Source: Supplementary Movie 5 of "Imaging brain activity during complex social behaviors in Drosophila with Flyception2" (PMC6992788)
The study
The authors build a system that tracks a freely moving adult Drosophila with steerable mirrors and images fluorescence in its brain through a window in the head, and use it in males around courtship and mating.

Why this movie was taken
It is a calcium-independent control for the ratio measurement. A virgin male, alone in the arena, carries P1a-Gal4, UAS-CD8-GFP and UAS-myr-tdTomato, so P1 neurons express GFP (green) and tdTomato (red), neither a calcium sensor. Panels, left to right: arena view (blue dot, tracked centroid of the male; arena 44 × 40 mm); fly view, with three reflective beads on the head coverslip as bright spots; tdTomato channel; GFP channel; tdTomato with the GFP/tdTomato ratio in P1 neurons in rainbow pseudocolour. Fly and fluorescence views are rotated and shifted by software so the fly faces the bottom. A slashed-o marks frames excluded from quantification for image quality. Fluorescence was acquired at 50 Hz; playback interval and scale bar are not given.

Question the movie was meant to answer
How does the GFP/tdTomato ratio in P1 neurons behave over time while the male moves freely alone?

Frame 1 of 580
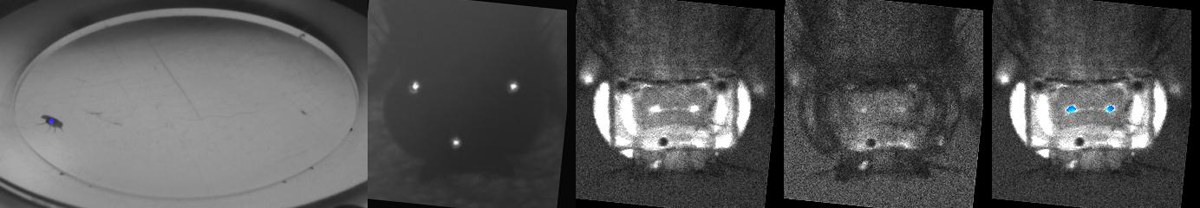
P1 neurons are male-specific cells of the protocerebrum; in other work, female pheromones activate them and driving them triggers sustained courtship (PMC4695383). Their arbors lie on both sides of the protocerebrum and cross the midline. With GCaMP, calcium entry during spiking would raise the green signal relative to tdTomato. Here both reporters are membrane-tethered and calcium-insensitive: CD8-GFP and myr-tdTomato sit in the same P1 membranes, so neural activity should not directly change their ratio. The control therefore asks how much the ratio drifts when only locomotion, head tilt, focus, brain movement and unequal bleaching act on it.

At the start, the virgin male is alone near the arena edge, with no female to provide courtship cues. tdTomato marks two compact P1 regions, one per hemisphere, joined by a thin process that is probably their commissural neurites. GFP is much fainter there and rises only modestly above the surrounding tissue, so background could influence the ratio. Both regions nevertheless have similar ratio values, a matched baseline for what follows. This value says nothing about P1 firing. The far brighter flanking bands are probably eye and head-tissue autofluorescence, outside the measured regions. One frame cannot show whether he is walking.

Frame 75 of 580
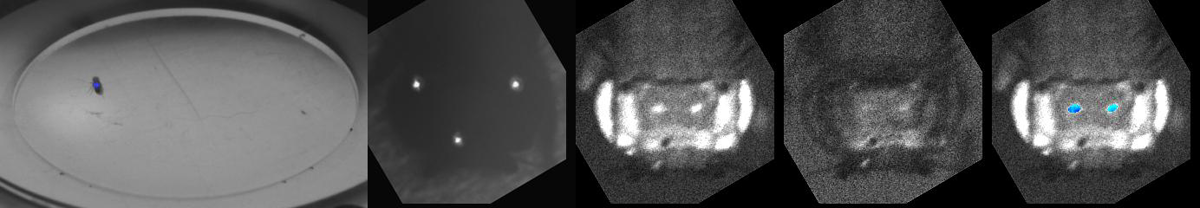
The male switches from standing to walking, giving the control its first real locomotor test. He stays put at the arena edge through about frame 27, turns by roughly 60 degrees (frames 28–31), walks into the arena, then turns by nearly 90 degrees by frame 63. While he stands, the P1 ratio flickers only slightly and the hemispheres stay matched on average. As he walks off, both P1 regions smear along the head's long axis and show mixed ratio values (frame 38), probably because the head moved during the exposure, mixing P1 signal with neighbouring tissue. Both return to compact, low-ratio spots by frame 50. The fastest parts of both turns (28–30 and 56–58) are blurred and excluded.

One hemisphere reads higher just after the first turn (31–33) and the other after the second, from frame 59 and still at frame 75. Between these, around frames 67–69, the regions smear and both read slightly higher together. Neither reporter senses calcium, so none of this is evidence of P1 firing. Blur, defocus or a changed head posture is likelier, because dim GFP makes the ratio sensitive to background. So far, walking adds small fluctuations, one of them shared, but no large rise.

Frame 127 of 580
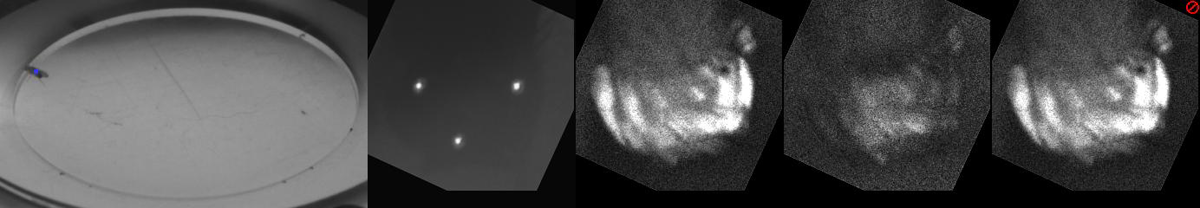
The male pauses, then turns and walks to the wall, and this pause tests whether the hemispheric difference belongs to the cells or to his movement. From about frame 84 to 110 he stands almost still, and the difference in P1 ratio disappears: both regions stay compact, low and closely matched on average, with the thin process between them faintly visible again. He then turns by about 75 degrees (frames 111–114 are excluded). A modest difference returns with the opposite side higher and holds through most of the walk (frames 117–125). A difference that fades at rest and swaps sides fits changing head posture or focus acting on dim GFP better than unequal expression or one-sided bleaching.

At frame 126, as he nears the wall, both P1 regions smear along the head's axis and their ratios rise together, to the highest shared value so far. The smear suggests that tissue background is being mixed into the measured areas. By frame 127 he is at the wall, and the head has probably rotated during the exposure. Its tissue smears into arcs, worst on one side, leaving only one P1 region recognisable. The frame is excluded, so it gives no P1 ratio.

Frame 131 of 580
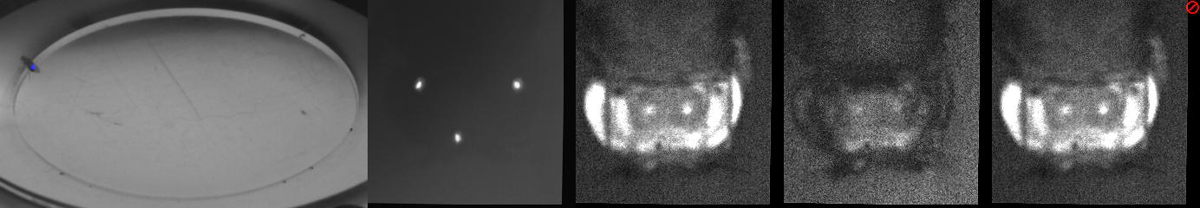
The male is pivoting at the wall, and the P1 image sharpens as his turn slows. His heading swings through roughly 20 degrees with little forward travel. About half of that comes in the first step, which supports the earlier reading that head rotation produced the arcs at frame 127. Frame 128 is still blurred and excluded. By frame 129 tdTomato again shows both compact P1 regions and a faint process between them, so the P1 arbors were intact and had only been blurred.

The ratio at frame 129 is higher in one hemisphere. One frame later the measured areas shrink to small patches and the difference reverses. Membrane GFP could not be made or lost that fast, so changing blur, focus, the smaller sampled area and noise in dim GFP over background are the likelier causes. Frame 131 is excluded again although tdTomato still shows both regions, so it yields no ratio. The two usable frames show no shared rise during this turn.

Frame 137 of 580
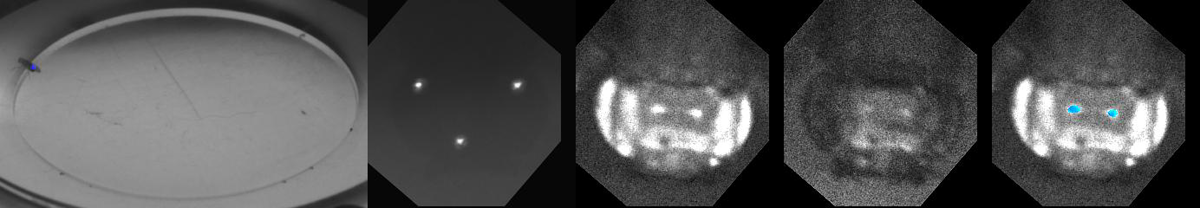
The male keeps pivoting beside the wall and gathers speed. His heading changes by only a few degrees at first, then by about 7 to 13 degrees per frame, roughly 35 to 40 degrees in all with little forward travel. His head attitude changes too: the narrower eye broadens until the two nearly match, and more tissue shows in front of the head, consistent with roll and pitch.

Both P1 regions stay compact, and their ratio goes from low values in both hemispheres at frame 132 to slightly higher, closer values at frame 137. The path is uneven, with a dip at frame 134 and steep gradients within both regions at frame 135; frame 136 is excluded. A rise this size lies within the fluctuation already seen while he moves, and is smaller than the shared rises at frames 67 and 126, so it is not a special effect of this pivot. Calcium cannot explain it. Blur and defocus probably mix background into the dim GFP signal, since the bead shadows soften as he turns faster. A shared shift this small in a GCaMP male would therefore be weak evidence of P1 firing.

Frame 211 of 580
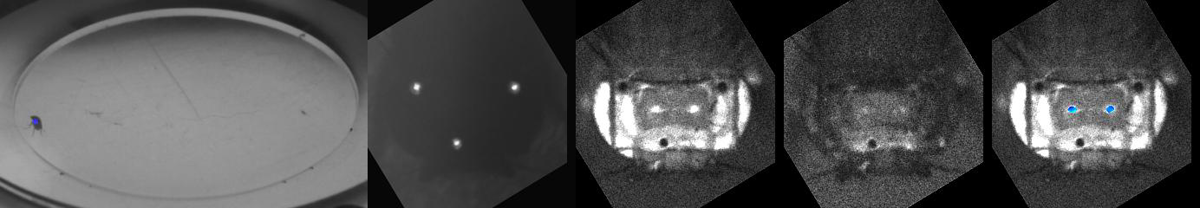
The male finishes his pivot, follows the wall for about 9 mm, then settles, and the P1 ratio ends lower in both hemispheres than at either earlier rest. From frame 146 to 152 one hemisphere is low while the other stays higher. After a further turn (159–162, blurred and excluded), both read slightly higher and closely matched on average while he walks (163–184). As the walk ends, both fall, the second hemisphere further, so the difference is reversed by frame 186. This second swap of sides again argues against a fixed difference in reporter expression.

From frame 199 to 211 he barely moves or turns. tdTomato shows both P1 regions and their thin connecting process crisply, yet the ratio stays at its new low level, one side slightly below the other. Sharper focus may remove tissue background that had inflated the ratio, but this cannot be the whole cause, because the first rest was just as sharp and read higher. So the ratio can shift in both hemispheres together, and stay shifted through a rest, without any calcium sensor. The cause is not visible here; a change in focal depth is one possibility.

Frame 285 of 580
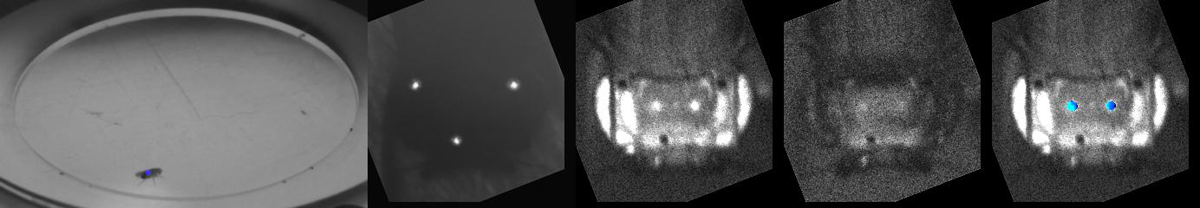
The male leaves his resting place and follows the wall, giving the control its longest walk so far. He sets off in a fast burst (about frames 220–230), swings about 60 degrees one way and back again (230–241), advances in a second burst around frames 246 to 260, turns about 55 degrees near frame 270, and slows as he heads slightly away from the wall by frame 285. The sharpest parts of these turns are excluded.

Walking brings no shared rise. Instead the P1 ratio stays low in both hemispheres, lowest of all at frames 243–266, so the low level seen at his last rest outlasts the rest. It ends around the turn near frame 270. One side mostly reads lower before that turn (frame 260), but after it the other side is lower in every readable frame from 273 to 290. At frame 285 both P1 regions look rounder and softer, as expected if the head is slightly out of focus.

A difference held for 18 frames is not frame-to-frame noise; it probably depends on how the head is posed. Roll is a poor guide, since the eyes are most unequal at frame 223, where the ratios are close. In a GCaMP male, a one-sided shift of this size, even a persistent one, would not establish P1 firing.

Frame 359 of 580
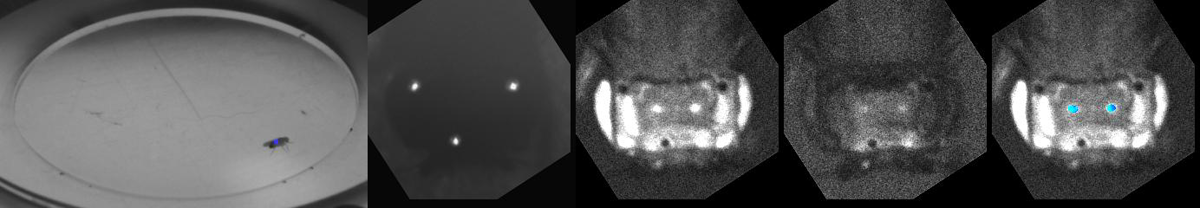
The male stops by the wall, giving the control another resting baseline, then turns and walks off along the arena edge. From about frame 297 to 322 he barely moves. tdTomato again shows both compact P1 regions and the thin process joining them, and their ratios are closely matched. They are higher than at his previous rest (199–211) and back near the level of his first two. Recovery of the fine process supports the earlier view that it fades from view with focus or tilt. Because the shared dip has reversed, progressive bleaching cannot account for it, as bleaching does not undo itself.

The ratio becomes less steady once he moves. Frames 334–335, during the turn, are blurred and excluded. From frame 336 to 350 the opposite hemisphere to that at frame 285 reads higher in nearly every frame; at frame 347 the P1 regions look soft and one eye is clearly broader. The eyes stay just as unequal from 351 to 359, yet the difference disappears, so roll alone does not set it. At frame 359 both regions are sharper and fairly matched, slightly above rest. This small shared rise is within the range seen during earlier walks and again cannot reflect calcium.

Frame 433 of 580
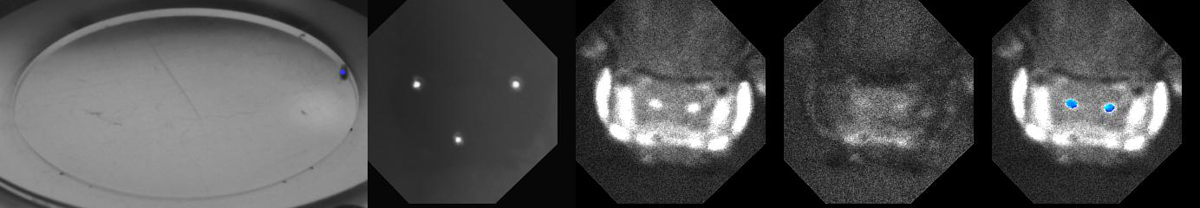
The male walks to the wall, pauses there, then turns and follows it. The small shared rise at frame 359 has faded by frame 371, while he is still walking, so stopping is not what reverses it. On this approach one hemisphere reads lower in most frames (365–378). He turns about 50 degrees on reaching the wall (379–382, excluded), and the other hemisphere is then lower in all 17 readable frames from 384 to 400, although his body stays in place. His head attitude changes early in the pause: the eyes go from unequal to nearly matched, and more tissue shows in front of the head. After that the pose holds and so does the difference. Standing still therefore does not guarantee a matched baseline, and this offset is too constant to be noise; head pose or focus is the likelier cause.

He turns again through frames 402–409, mostly excluded. Both P1 regions then read slightly higher together, clearly at frame 421, and drop by frame 433. In that last frame the whole head image sits skewed relative to the aligned beads while he is turning fast, about 18 degrees in a frame, so it probably reflects the turn outrunning the alignment more than head tilt.

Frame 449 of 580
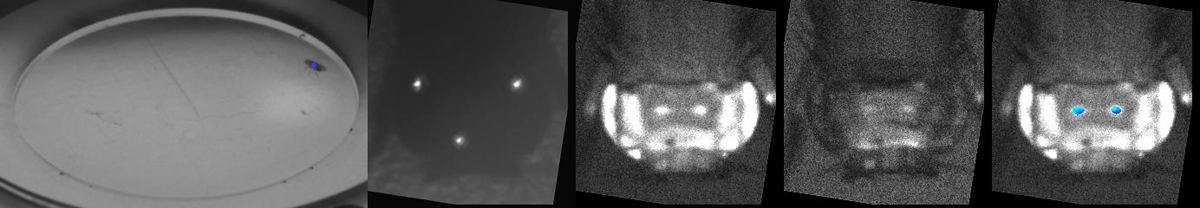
The male turns away from the wall and walks along the arena edge, and the P1 ratio fluctuates without any large shared rise. Most of the turn, about 45 degrees, is over by frame 436; frames 434 and 435 are excluded. He then advances, slowing from about frame 444. Autofluorescent spots appear beside the head, mainly on one side at frame 441 and on the other at frame 444. They are probably foreleg segments swinging into view as he steps.

At frame 436 one hemisphere reads higher while the head image is still skewed relative to the aligned beads. The skew is gone by frame 438, as the rotation slows, which fits the view that it comes from fast turning. Both ratios are low in that frame. By frame 444 they are mixed and slightly higher, and at frame 449 they remain only modestly different. On average over this stretch neither side is higher. Both regions stay compact in tdTomato, so the membranes are probably unchanged. Small differences therefore continue after the skew has gone, which supports a contribution from noise and background in dim GFP.

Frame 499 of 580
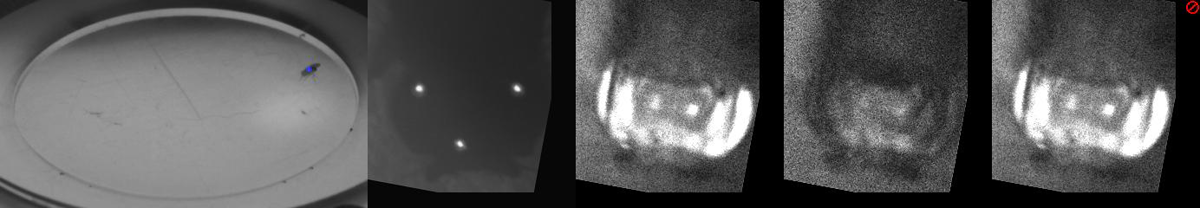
The male stops near the arena edge and holds almost still from about frame 457 to 491, then turns by nearly 90 degrees by frame 499. The autofluorescent spots beside both eyes sharpen and stay in place while he stands, which supports the earlier view that they are leg segments, now planted.

This rest helps separate noise from movement. His head attitude barely changes and tdTomato shows both P1 regions equally compact throughout, yet the ratio still flickers: nearly matched at frames 466 and 482, slightly lower in one hemisphere at frame 474. The difference in one frame does not predict the next and averages to zero, as expected of noise in dim GFP. This is unlike the steady one-sided offset at frames 384–400, so noise and head pose are probably two separate sources. The values are slightly higher than at earlier rests, so a small bleaching drift remains possible, though the rest level has gone down as well as up.

At frame 499 the whole head image is skewed relative to the aligned beads, as at frame 433 during another fast turn, and one eye looks narrower. One P1 region looks dimmer in tdTomato, probably from blur, and the frame is excluded, so it gives no ratio.

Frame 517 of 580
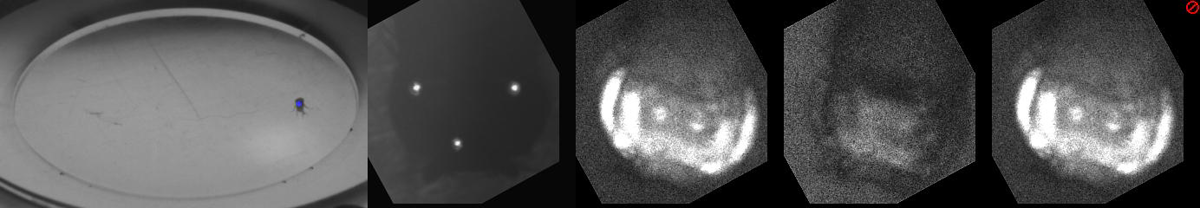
The male comes out of his turn and walks a nearly straight course along the arena edge until frame 514, fastest at first and slowing, then turns again. By frame 502 tdTomato shows both P1 regions compact and similarly bright, so the dimming at frame 499 was probably blur or focus, not loss of reporter.

On this straight walk the hemispheric difference first favours one side and then flickers. One region reads lower at frames 501 and 502, on the side of the narrower eye, and the two nearly match at frame 505. From frame 508 to 514 the eyes are nearly equal and the lower side changes almost every frame: one at 508 and 511, the other at 509, with little difference at 513 and 514. His heading hardly changes, so noise in dim GFP is the likelier cause of this flicker. There is no large shared rise.

Leg-like spots appear beside one eye, then the other, as expected from stepping. At frame 517 rotation smears and skews the head and the opposite P1 region now looks dimmer; the frame is excluded.

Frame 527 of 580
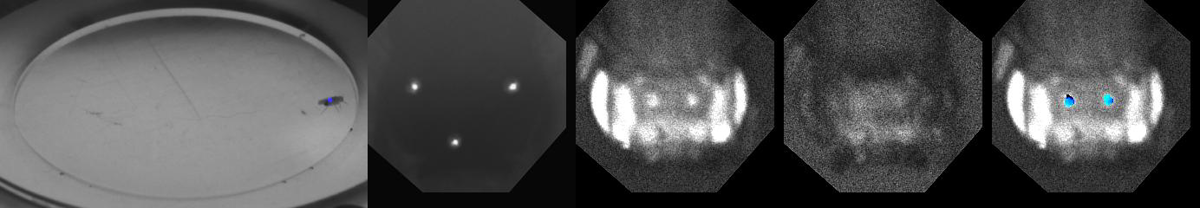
The male finishes his sharp turn by about frame 522, then walks toward the nearby arena edge with little further change of heading, and the P1 ratio becomes readable again without a large shared rise. Through frame 520 the head is still rotating: both P1 regions smear into short streaks at frame 519, and these frames are excluded. By frame 522 tdTomato shows two compact, similarly bright regions, so the dimmer region at frame 517 was probably blurred rather than short of reporter.

At frames 521 to 523 the ratios are low, with one hemisphere slightly lower, and by frames 524 and 525 they match closely, even though the bead shadows over the brain are softening. Mild defocus alone therefore need not shift the ratio or separate the sides. By frame 527 the other hemisphere reads lower. This time the lower side is that of the broader eye, opposite to frame 502, which weakens any simple link to head roll and favours noise and background in dim GFP.

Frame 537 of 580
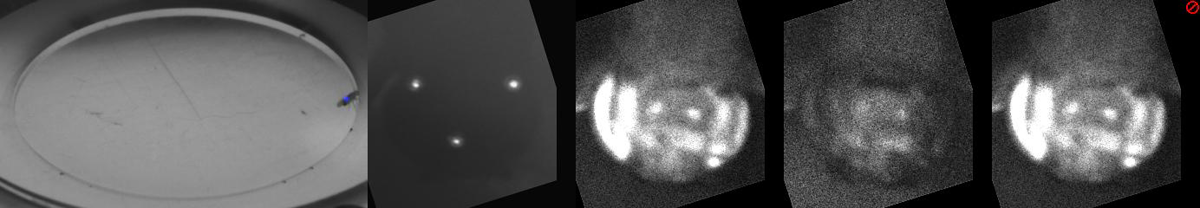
The male walks straight to the wall, reaches it by about frame 532, then pivots, with most of the turn after frame 534. On the approach, the small hemispheric ratio difference comes and goes within a few frames: the hemisphere that is lower at frame 527 is level with the other, or slightly above it, at frames 528 and 529, then lower again from 530 to 532. His heading and eye widths change little meanwhile, so noise in the dim GFP signal is a likelier cause than roll or any change in P1 membranes.

Frame 534, at the wall, is smeared and excluded. By frame 535 tdTomato shows both P1 regions again, with the whole head, eyes included, skewed relative to the aligned beads while he turns at about 17 degrees per frame, as in earlier fast turns. Their ratios are fairly close, with some mixing and no large shared rise. By frame 537 one side of the head smears into arcs as he turns. Both P1 regions remain recognisable in tdTomato, and GFP shows faint spots at matching places, but the frame is excluded and gives no ratio.

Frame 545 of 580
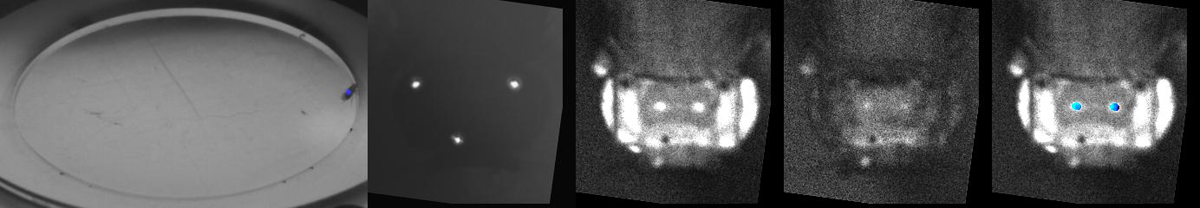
The male brings his pivot to an end beside the wall and edges along it, and the P1 ratio becomes readable as his head rotation slows. Most of this turn, roughly 15 degrees, is over by frame 541, with little more by frame 545. The arcs at frame 537 clear and tdTomato again shows two compact, level P1 regions, so the skew disappears with the fast rotation.

At frame 540 the eyes are nearly equal and the ratios are low and fairly close. As one eye narrows, consistent with roll, the hemisphere on that side reads clearly higher at frames 541 and 545. It is the higher one, if only slightly, in all six readable frames from 539 to 546, so it led before the eyes became unequal. At frame 502 the narrower-eye side read lower, so roll has no fixed effect on the ratio. At frame 544 both regions stretch sideways with mixed values, probably from head motion during exposure. P1 GFP remains dimmer than the autofluorescent tissue at the front of the head, leaving it open to background and noise. There is no large shared rise.

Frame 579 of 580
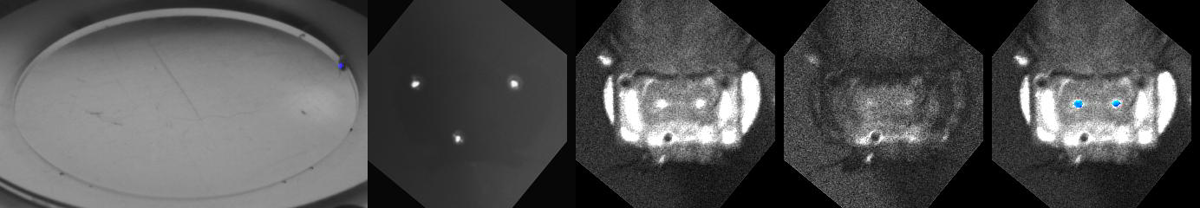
The male turns about 35 degrees along the wall, walks a short way, and is almost still from frame 568, ending the control at rest. While he moves, both P1 regions stretch and soften, and from frame 549 to 556 their ratios read slightly higher together, the clearest run of shared rise so far; at frame 556 they are mixed, with low values along the edges. The regions are blurred here, as at frames 67 and 126, so background mixed into the measured areas is a likely cause. At frame 562 the whole head sits displaced sideways relative to the aligned beads, and the frame is excluded.

At rest, tdTomato again shows compact P1 regions and their fine connecting process, and the ratios return to low, closely matched values near those of the first rest. One eye stays clearly narrower, consistent with sustained roll, so roll alone need not separate the hemispheres. P1 membranes are probably unchanged throughout. The movie shows small, reversible fluctuations in both directions but no large sustained rise. Resting levels dipped in mid-movie and recovered, so any bleaching drift is smaller than that dip. In a GCaMP male, only larger, sustained changes would point convincingly to P1 activity.

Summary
P1 neurons are male-specific brain cells that, in other work, trigger sustained courtship (PMC4695383). In this male their membranes carry CD8-GFP and myr-tdTomato, neither of which senses calcium, so firing should not directly change the ratio. He begins alone at the arena edge with similar, low ratios in both hemispheres (frame 1). He then alternates walks, turns and pauses, mostly along the wall. Fast turns smear or skew the head image, and most of the 84 excluded frames fall there. tdTomato soon shows both compact P1 regions again, so the arbors were blurred rather than altered. Three kinds of fluctuation appear. At rest the ratio flickers from frame to frame without pattern (457–491), as noise in dim GFP would. One-sided offsets last up to about 20 frames and swap sides, mostly after turns (273–290, 384–400). Shared shifts also occur: small rises, mainly in blurred frames (67, 126, 549–556), and a dip in both hemispheres from about 185 to 266 that later recovers. Head pose, focus and background are the likely causes of the slower shifts, while the P1 membranes probably stay unchanged.

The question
The movie answers the question clearly in qualitative terms but only partly in quantity. The P1 GFP/tdTomato ratio stays low, with small, reversible fluctuations and no large sustained rise during walking, turning or rest. Nine-tenths of readable frames keep the two-hemisphere mean within roughly a tenth of the rainbow scale, if it is a standard one. In the paper's companion movies, a courting GFP male stays in the same narrow band, while a courting GCaMP male ranges several times more widely in one hemisphere, if the colour scales match. The baseline is not perfectly flat: the rest at 199–218 reads lower than the rests at 1–26, 84–110 and 297–322. Sharper frames read slightly lower than blurred ones, and differences between hemispheres are about half again as variable while he walks. Fast turns are the weak point, because they are mostly excluded. Pseudocolour without a scale bar cannot give ratios in absolute units, slight bleaching drift smaller than the mid-movie dip remains possible, and this is one male.

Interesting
First, the ratio falls in both hemispheres near frame 185, stays low through a rest and a walk, and recovers after a turn near frame 270, while nearby brain tissue does not show the same fall. A change in focal depth is likeliest. GFP can also dim with acidity, and activity lowers internal pH by about 0.1 unit in Drosophila larval nerve terminals (PMC4282566), so a small physiological effect is not excluded. Confidence is high for the dip, low for its cause. Stepping focus in a still male, and repeating with a pH-resistant green protein, would separate these.

Second, one-sided offsets can persist while he stands (384–400) and reverse after he turns, yet eye width, a sign of roll, predicts them poorly. Confidence is high for the pattern, low for the cause. Tilting a head-fixed male through known angles would show which pose, if any, produces them.

Third, the male repeatedly follows the wall and pauses there. Flies prefer arena boundaries, and modelling suggests that directional persistence plus local wall attraction can account for much of this (PMC3468593). Confidence is high for the pattern, low for the cause here. Tracking many males in arenas of different shapes, with and without imaging light, would test it.

